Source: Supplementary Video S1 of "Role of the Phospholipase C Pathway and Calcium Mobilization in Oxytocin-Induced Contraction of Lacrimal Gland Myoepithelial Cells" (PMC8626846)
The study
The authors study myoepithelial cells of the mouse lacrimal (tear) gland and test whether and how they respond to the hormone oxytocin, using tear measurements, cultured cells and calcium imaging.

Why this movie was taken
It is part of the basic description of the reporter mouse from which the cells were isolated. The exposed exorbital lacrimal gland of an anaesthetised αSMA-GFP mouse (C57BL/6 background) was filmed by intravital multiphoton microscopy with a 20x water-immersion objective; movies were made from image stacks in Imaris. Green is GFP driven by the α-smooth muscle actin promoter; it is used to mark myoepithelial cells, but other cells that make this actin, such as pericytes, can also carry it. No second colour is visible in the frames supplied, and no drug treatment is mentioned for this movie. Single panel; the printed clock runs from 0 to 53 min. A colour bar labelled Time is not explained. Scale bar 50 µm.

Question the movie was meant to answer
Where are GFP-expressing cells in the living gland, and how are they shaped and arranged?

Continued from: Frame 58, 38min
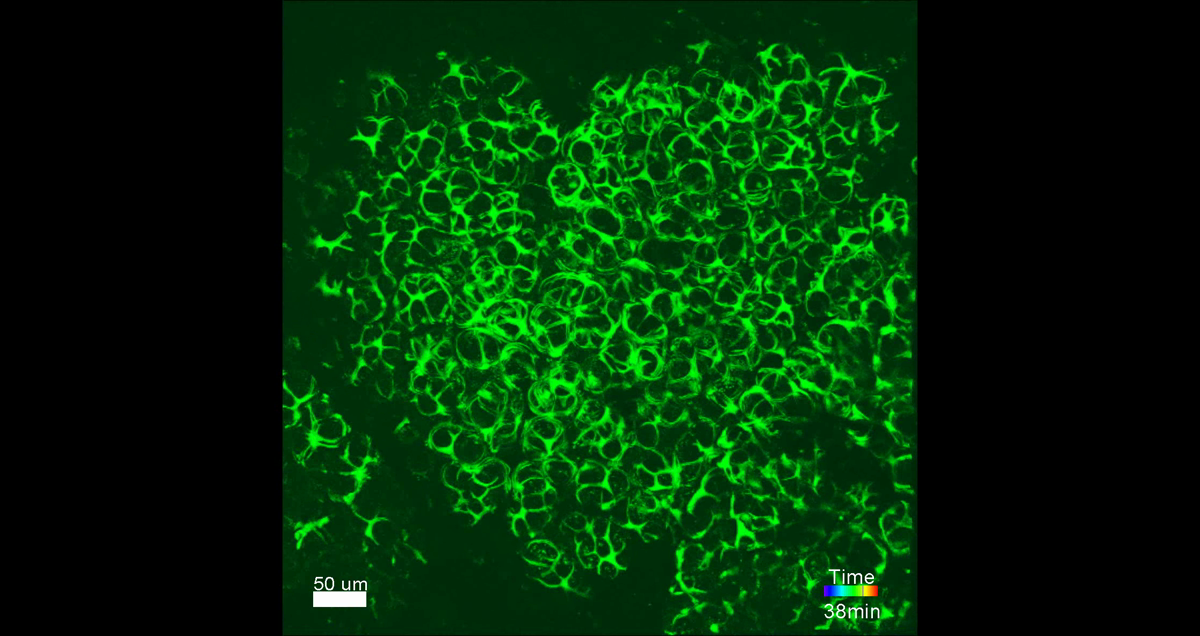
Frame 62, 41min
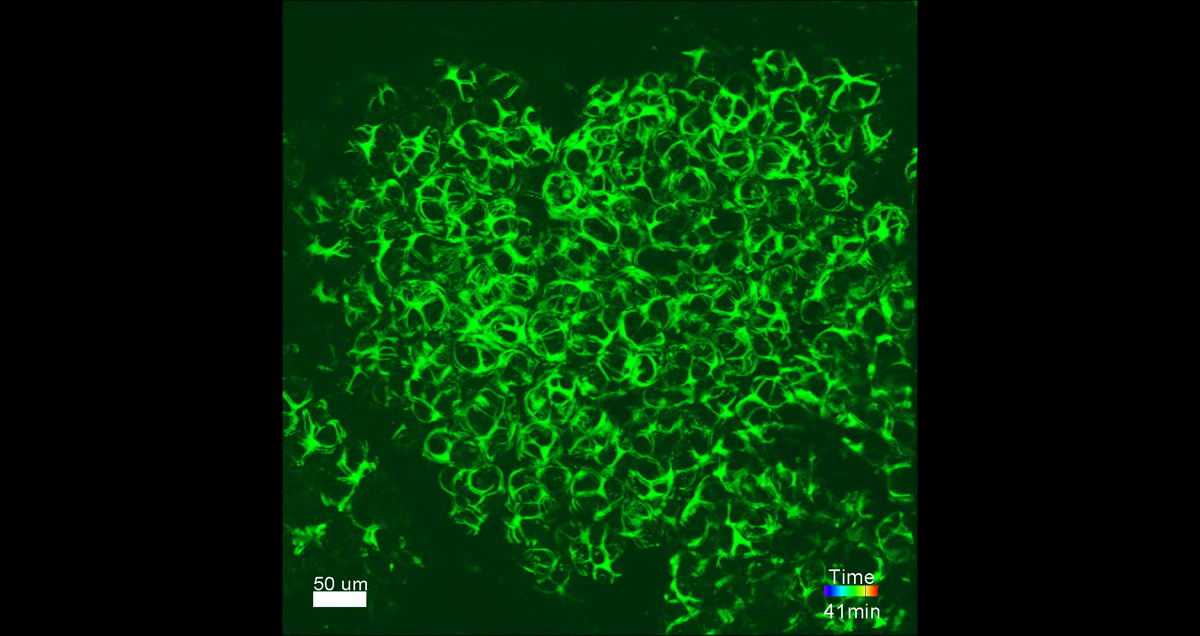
The myoepithelial baskets remain at rest while the gland carries them another 7–9 µm, in much the same direction across the lobule. The many-armed star cell still spans its acinus, and the three-branched basket shows no measurable narrowing, so the displacement again looks passive rather than contractile.

The tissue probably also shifted in depth, especially in the last minute. A large central basket then loses much of its upper arc, and the star cell below the lobule's lower tip fades with its neighbouring ring. Meanwhile, the intermittent side-margin basket reappears by 40 minutes, weakens, and is partly visible again at 41. Neither promoter switching, given how long GFP persists in cells, nor process regrowth would reverse so quickly.

The oval basket in the upper middle has a less complete rim but a similar width, so I would not call it relaxed or squeezed. Comb-like, doubled arms are widespread again, which leaves small twitches unresolved.

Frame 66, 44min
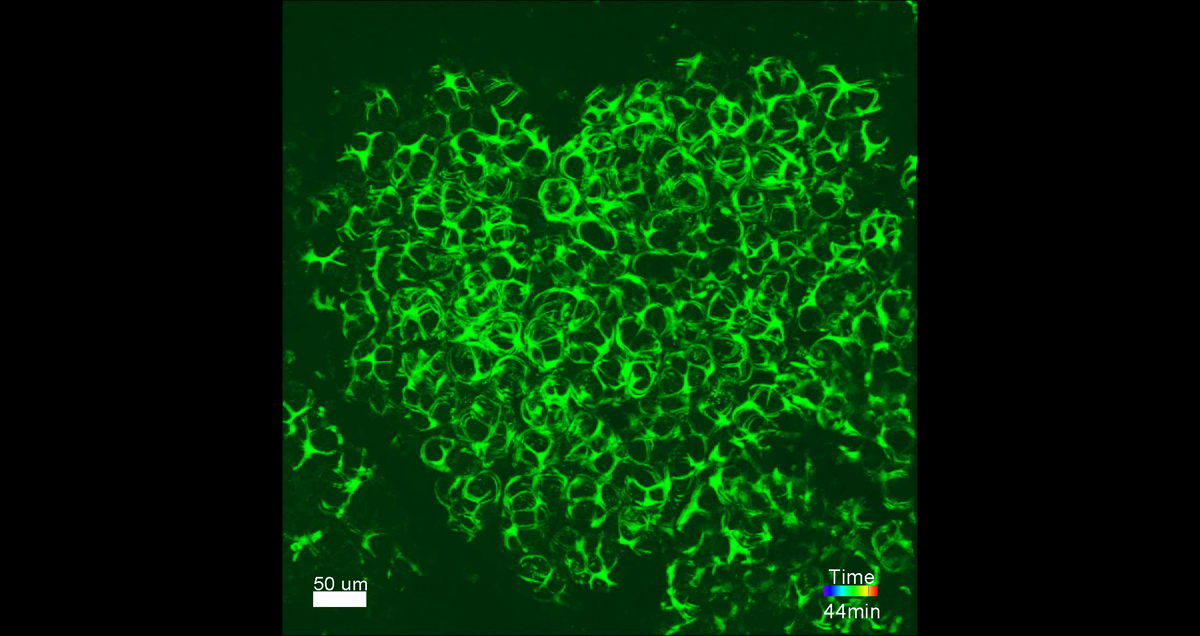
The myoepithelial baskets remain at rest, carried together another 7–8 µm while the acini they wrap keep their size. The three-branched basket, the many-armed star cell and the central basket with the thick, scalloped inner outline show no lasting narrowing, so the movement still looks passive.

The large central basket that had lost its upper arc regains it within about a minute and keeps it to the end of the interval, now doubled. The oval basket in the upper middle again has a nearly complete rim at a similar width. Such a quick return of old outlines supports a reversible change in depth, rather than retraction and regrowth of processes.

On the side margin, a cell with comb-like arms resolves into a four-armed cross by about 42 minutes, while the many-armed star cell's rim is doubled at 44. Motion copies therefore come and go locally, and brief single-cell twitches remain untested. Far beyond the lobule's upper edge, the drift starts to bring a separate labelled structure into view at 42 minutes; too little of it shows to identify it.

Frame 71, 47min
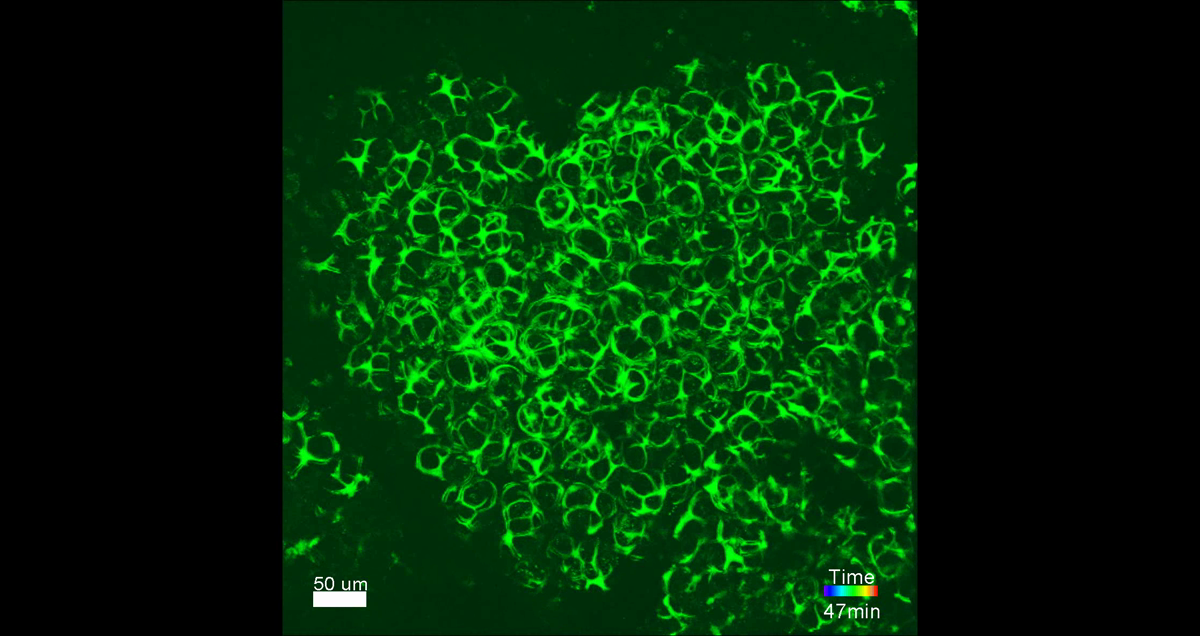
The myoepithelial baskets remain at rest, carried together by about 7–9 µm, with the acini they wrap neither squeezed nor widened. The three-branched basket keeps its spokes and width. The many-armed star cell loses its doubled rim but not its radiating arms, so the sharper view again shows the original cell shape, not withdrawn processes.

Near the lobule's side, a large spoked wheel, about 50 µm across, regains clear outlines by 46 minutes after its arms had been doubled at 41–44. It has the same spokes as at the start of the movie, so the wheel is a lasting arrangement and not a new one. One branched cell cupping an acinus would look like this, although overlapping arms of two cells are possible. A small margin cell fades while rings on the opposite lower edge become clearer, fitting renewed tilt.

Beyond the lobule's upper edge, the labelled structure that drifted into view becomes distinct by 45–46 minutes as bright bodies joined by a thin strand, without basket form. It could be vessel-associated muscle or pericytes, a duct, or the rim of another lobule.

The central basket's inner outline thins without a change in outer size, further weakening the idea of local tightening.

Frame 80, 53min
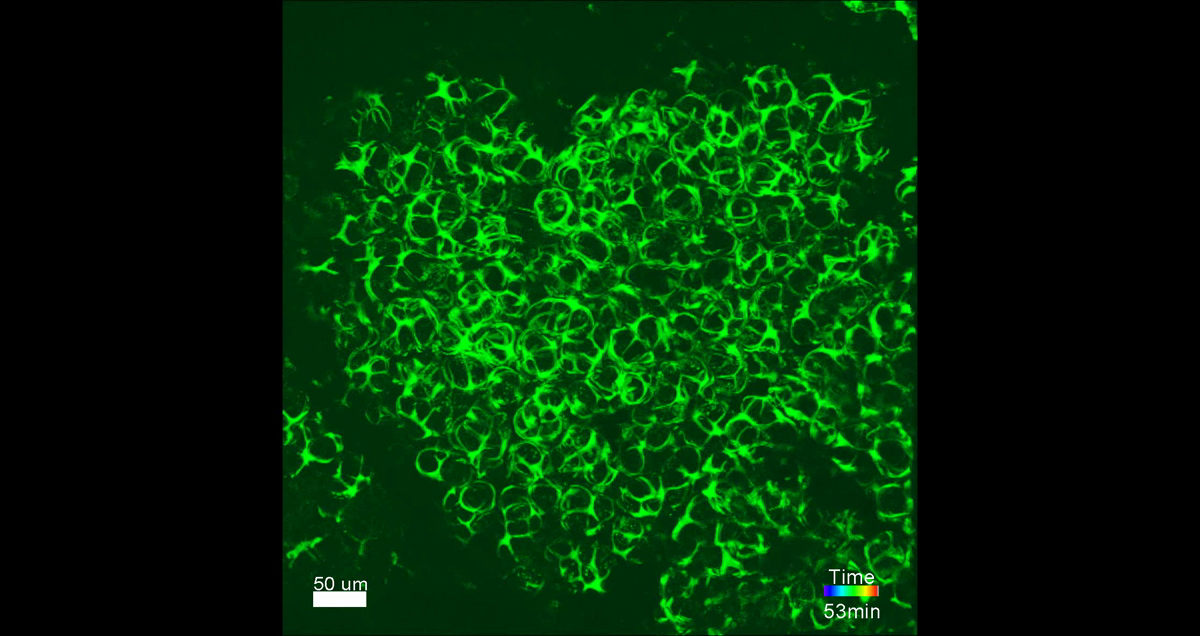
The myoepithelial baskets finish the 53 minutes as they began, wrapping their acini with no lasting squeeze. The gland ends this interval only a few micrometres from where it was, a smaller net shift than in earlier intervals. The three-branched basket keeps its spokes and width, and the many-armed star cell still spans its acinus. The spoked wheel stays about 50 µm across, so its shape is a stable arrangement of arms, although one cell or two could form it.

Parallel arms appear around 48 minutes, mostly resolve by 49, then return between 51 and 53, even fringing star cells at opposite margins. Such reversible, widespread doubling again fits small tissue movements better than new processes. The central basket's inner outline thickens again at about 35 µm outer width, so that feature fluctuates without measurable tightening.

The movie therefore shows a durable, branched network around acini. It does not reveal resting tension, brief twitches or how these cells would answer oxytocin.

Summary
Myoepithelial cells wrap the acini of this living lacrimal gland in open, branched baskets. From other work, their α-smooth muscle actin lets them contract against the secretory cells and help move tear fluid; here GFP reports αSMA promoter activity and outlines the cells, but not force or calcium.

From 0 to 53 min the baskets keep their form. The three-branched basket near the lobule's upper edge stays about 36–38 µm across, and the many-armed star cell keeps spanning its roughly 48–50 µm acinus. Eight baskets followed throughout keep their size to within about 5%, and the area of the lobule as a whole is unchanged. For comparison, oxytocin shortened acinar diameter by 13% in excised mouse lacrimal lobules [PMC6028591]; a lasting squeeze of that size should have been visible here. Brief twitches remain untested.

Meanwhile the tissue carries the baskets about 95–100 µm, almost always in the same direction: up to about 6 µm per minute around 17–20 min, 2–3 µm per minute around 38–47 min, and slowly after that. Such shared, one-way movement points to settling or drift of the exposed gland, not contraction. The lobule probably also tilts: cells at the lower tip fade from about 12 min and are mostly gone by 40, while cells beyond the upper margin appear from about 17 min and stay. A side-margin basket flickers in and out between 26 and 44 min. Parallel arms that come and go are most likely motion copies, since they lie about 5 µm apart along the direction of travel.

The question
The movie answers this clearly for shape and arrangement, and partly for location and identity. GFP-expressing cells are stellate, with tapering, branching processes that curve around rounded, unlabelled interiors and leave open windows between them. They are packed throughout the lobule, one basket beside the next. The frames from 0 to 12 min show stars, spoked baskets and rings best; 29 and 53 min confirm that the pattern persists. Frames at 17–19 and 41–44 min are poorer for counting arms because of doubling.

That the interiors are acini, and the labelled cells myoepithelial, rests on shape and known anatomy, since no second marker is visible. In the paper's companion movie with a vessel dye, vessels run as separate thin strands among the baskets, and the authors report few GFP-positive pericytes, which supports this reading. Cells per acinus, position relative to the basement membrane, and any duct or pericyte label remain unresolved.

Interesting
First, one central basket has a nearly complete, thick rim with a scalloped inner outline (0, 29 and 53 min), unlike most of its open neighbours. It could be an intercalated duct, a vessel in cross-section or a densely covered acinus. The difference is clear, its identity uncertain; duct, endothelial and keratin-14 staining with depth reconstruction would test it.

Second, small bright specks lie inside or beside some acini, notably toward the lobule's lower tip at 0 and 29 min. They might be autofluorescent granules, debris in macrophages or cut tips of processes. Confidence is low; imaging unlabelled littermates, spectral separation and a macrophage marker would help.

Third, a labelled, band-like structure enters at the upper corner from about 42 min and is distinct by 46, beyond the lobule and without basket form. It could be vessel wall with smooth muscle or pericytes, a duct, or the edge of another lobule. Its presence is clear, but its identity is a guess; an injected vascular dye would distinguish a vessel.

